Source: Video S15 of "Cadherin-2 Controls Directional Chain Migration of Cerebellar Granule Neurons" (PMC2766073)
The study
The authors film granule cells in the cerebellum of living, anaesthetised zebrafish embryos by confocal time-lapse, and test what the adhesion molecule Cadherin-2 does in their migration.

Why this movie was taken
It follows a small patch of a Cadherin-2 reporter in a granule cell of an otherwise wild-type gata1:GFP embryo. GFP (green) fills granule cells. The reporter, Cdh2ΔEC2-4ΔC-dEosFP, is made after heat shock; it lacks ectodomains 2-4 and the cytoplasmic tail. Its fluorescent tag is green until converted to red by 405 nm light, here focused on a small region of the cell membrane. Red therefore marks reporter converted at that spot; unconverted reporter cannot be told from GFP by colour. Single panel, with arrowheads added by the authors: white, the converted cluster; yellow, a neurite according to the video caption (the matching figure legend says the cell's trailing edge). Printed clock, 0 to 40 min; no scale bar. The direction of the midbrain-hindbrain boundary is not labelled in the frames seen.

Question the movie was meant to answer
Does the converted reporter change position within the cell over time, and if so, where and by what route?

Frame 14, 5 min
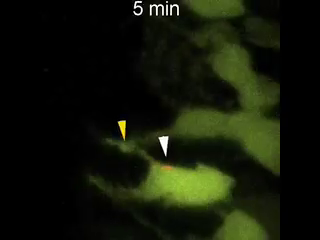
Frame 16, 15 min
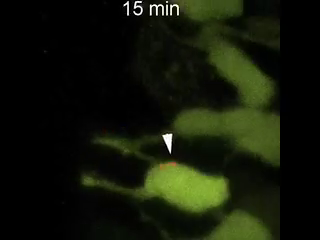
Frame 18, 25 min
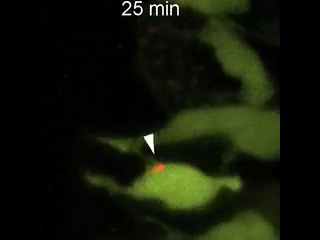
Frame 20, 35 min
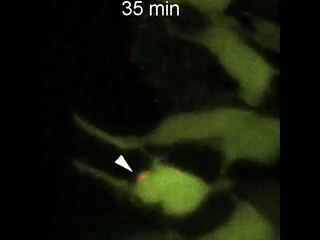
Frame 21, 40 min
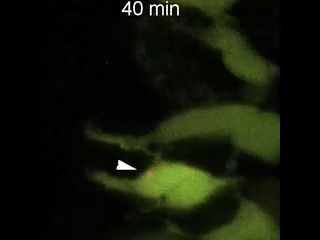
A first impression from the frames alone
Converted cluster moves ahead while that end of the soma stays nearly still. Seen: from 15 to 25 min the cluster travels with the soma. Between 25 and 30 min it moves clearly toward the process-facing end although that end hardly advances, and by 35 min it lies on a small lobe between the two processes. Established: the reporter has no catenin-binding tail, so it cannot couple to actin through catenins itself. Inference: it may be carried by intact Cadherin-2, cortical flow or submembrane vesicles, in a two-phase pattern of ride then overtake. An alternative is that one patch left focus and another entered it.

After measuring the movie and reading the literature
Adhesion patch slides toward the cell's front
In the one zebrafish granule neuron filmed this way, a red-marked adhesion reporter patch shifts about 1.4 micrometres forward past a neurite base while the front of the cell body barely advances; the authors already report this forward shift, and a single optical plane cannot prove it is always the same patch.

What could not be tested comes first. No volume data show that the red patch is the same throughout, no inert converted protein was filmed, and the two other movies opened cannot test the step. Everything below is one event in one cell.

The first reader noticed that the converted Cadherin-2 reporter patch rides with the granule cell body until 25 min and then moves ahead while that end of the soma hardly advances. The pixels bear this out. From 15 to 25 min the patch moves 10 px toward the processes and the soma front 8. From 25 to 35 min the patch moves another 15 px, about 1.4 um by the scale bar of Figure 10B, and the front about 2. The gap to the front is 22-26 px up to 25 min, falls to 18 and 9, and reopens to 14. Neither soma nor red thresholds remove the step. Field drift could not be excluded from landmarks, which disagree, but it cannot change a gap measured inside the cell.

The split into two phases is softer than it looks. Measured from the upper neurite base, the patch starts closing in between 15 and 20 min, crosses between 25 and 30 min, and slips back at the end. Meanwhile the rear retracts about 20 px, so the cell is rounding up.

Whether one patch moves is less secure. Red rises about five-fold from 10 to 25 min and then drops, with soma green nearly constant. During the step the middle of the flank loses about 2.5 times more red than the front gains. Some red is on the front flank at 0 min, near where the patch ends up; a red band lines the flank at 30 min and a second patch appears at the rear at 35 min. In one plane, a focus change could make or exaggerate the jump. This also sits badly with the paper's statement that steady fluorescence indicates stable clusters.

My best reading, only modestly favoured, is forward redistribution of reporter along the surface, helped by reshaping. The reporter binds full-length Cadherin-2, so intact cadherin could carry it; cortical flow, membrane slip and vesicles are untested.

The core event is what the movie was made to show. Caption, text and Figure 10 describe clusters passing a neurite within the membrane toward the front, and the Discussion names the candidate mechanisms. Only the gap measurement and the unsteady red are added. Outside it, the nearest result, JAM-C in mouse granule neurons, runs the other way.

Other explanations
1. Patch exchange or focus change (about 33%). For: red already at the front flank at 0 min and left of the main cluster at 5 min; five-fold rise then fall of red; mid-flank loss about 2.5 times the front gain; diffuse flank band at 30 min and new rear patch at 35 min. Against: position shifts in one direction over 15-35 min, with compact patches at 20, 25 and 35 min.
2. Passive reshaping as sole cause (about 10%; likely contributor). For: soma area falls 3001 to 2569 px and a lower notch appears at 30 min; rear retraction. Against: the patch passes the neurite base, though whether that base is fixed in the membrane, and which cell the upper neurite belongs to, is not shown.
3. Stage drift or display scaling (about 2%): drift cannot change an internal gap; soma R/G and green are stable from 5 min.

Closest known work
PMC2766073 (opened; nearest, the source): same cell, same forward movement past the neurite. Left as new: only the measured gap to the soma front and the unsteady, non-conserved red.
PMC2764855 (opened; synopsis): repeats that Cadherin-2 gathers at the front before each step.
PMC4289176 (passages opened): JAM-C adhesions in mouse granule neurons start in the leading process and the soma moves past them; opposite sense, different receptor, in culture.
PMC3062553 (passages opened): endocytosis shifts adhesion proteins in migrating neurons; no converted cadherin patch.
PMC5002984, PMC10630928 (search results only, not opened): N-cadherin endosomal trafficking in cortical neurons.

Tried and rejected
First drift test: withdrawn, border-locked. Second drift test with positive control: landmarks disagree, so the claim now rests on the internal cluster-front gap. Soma and red thresholds: do not remove the step. Display rescaling: soma R/G and green stable from 5 min; the darker 0 min frame was not used for intensity. Soma rotation as sole cause: ellipse orientation stays 75-86 degrees with no steady turn. Strict two-phase motion: weakened. S14 and S6 as controls: unsuitable.

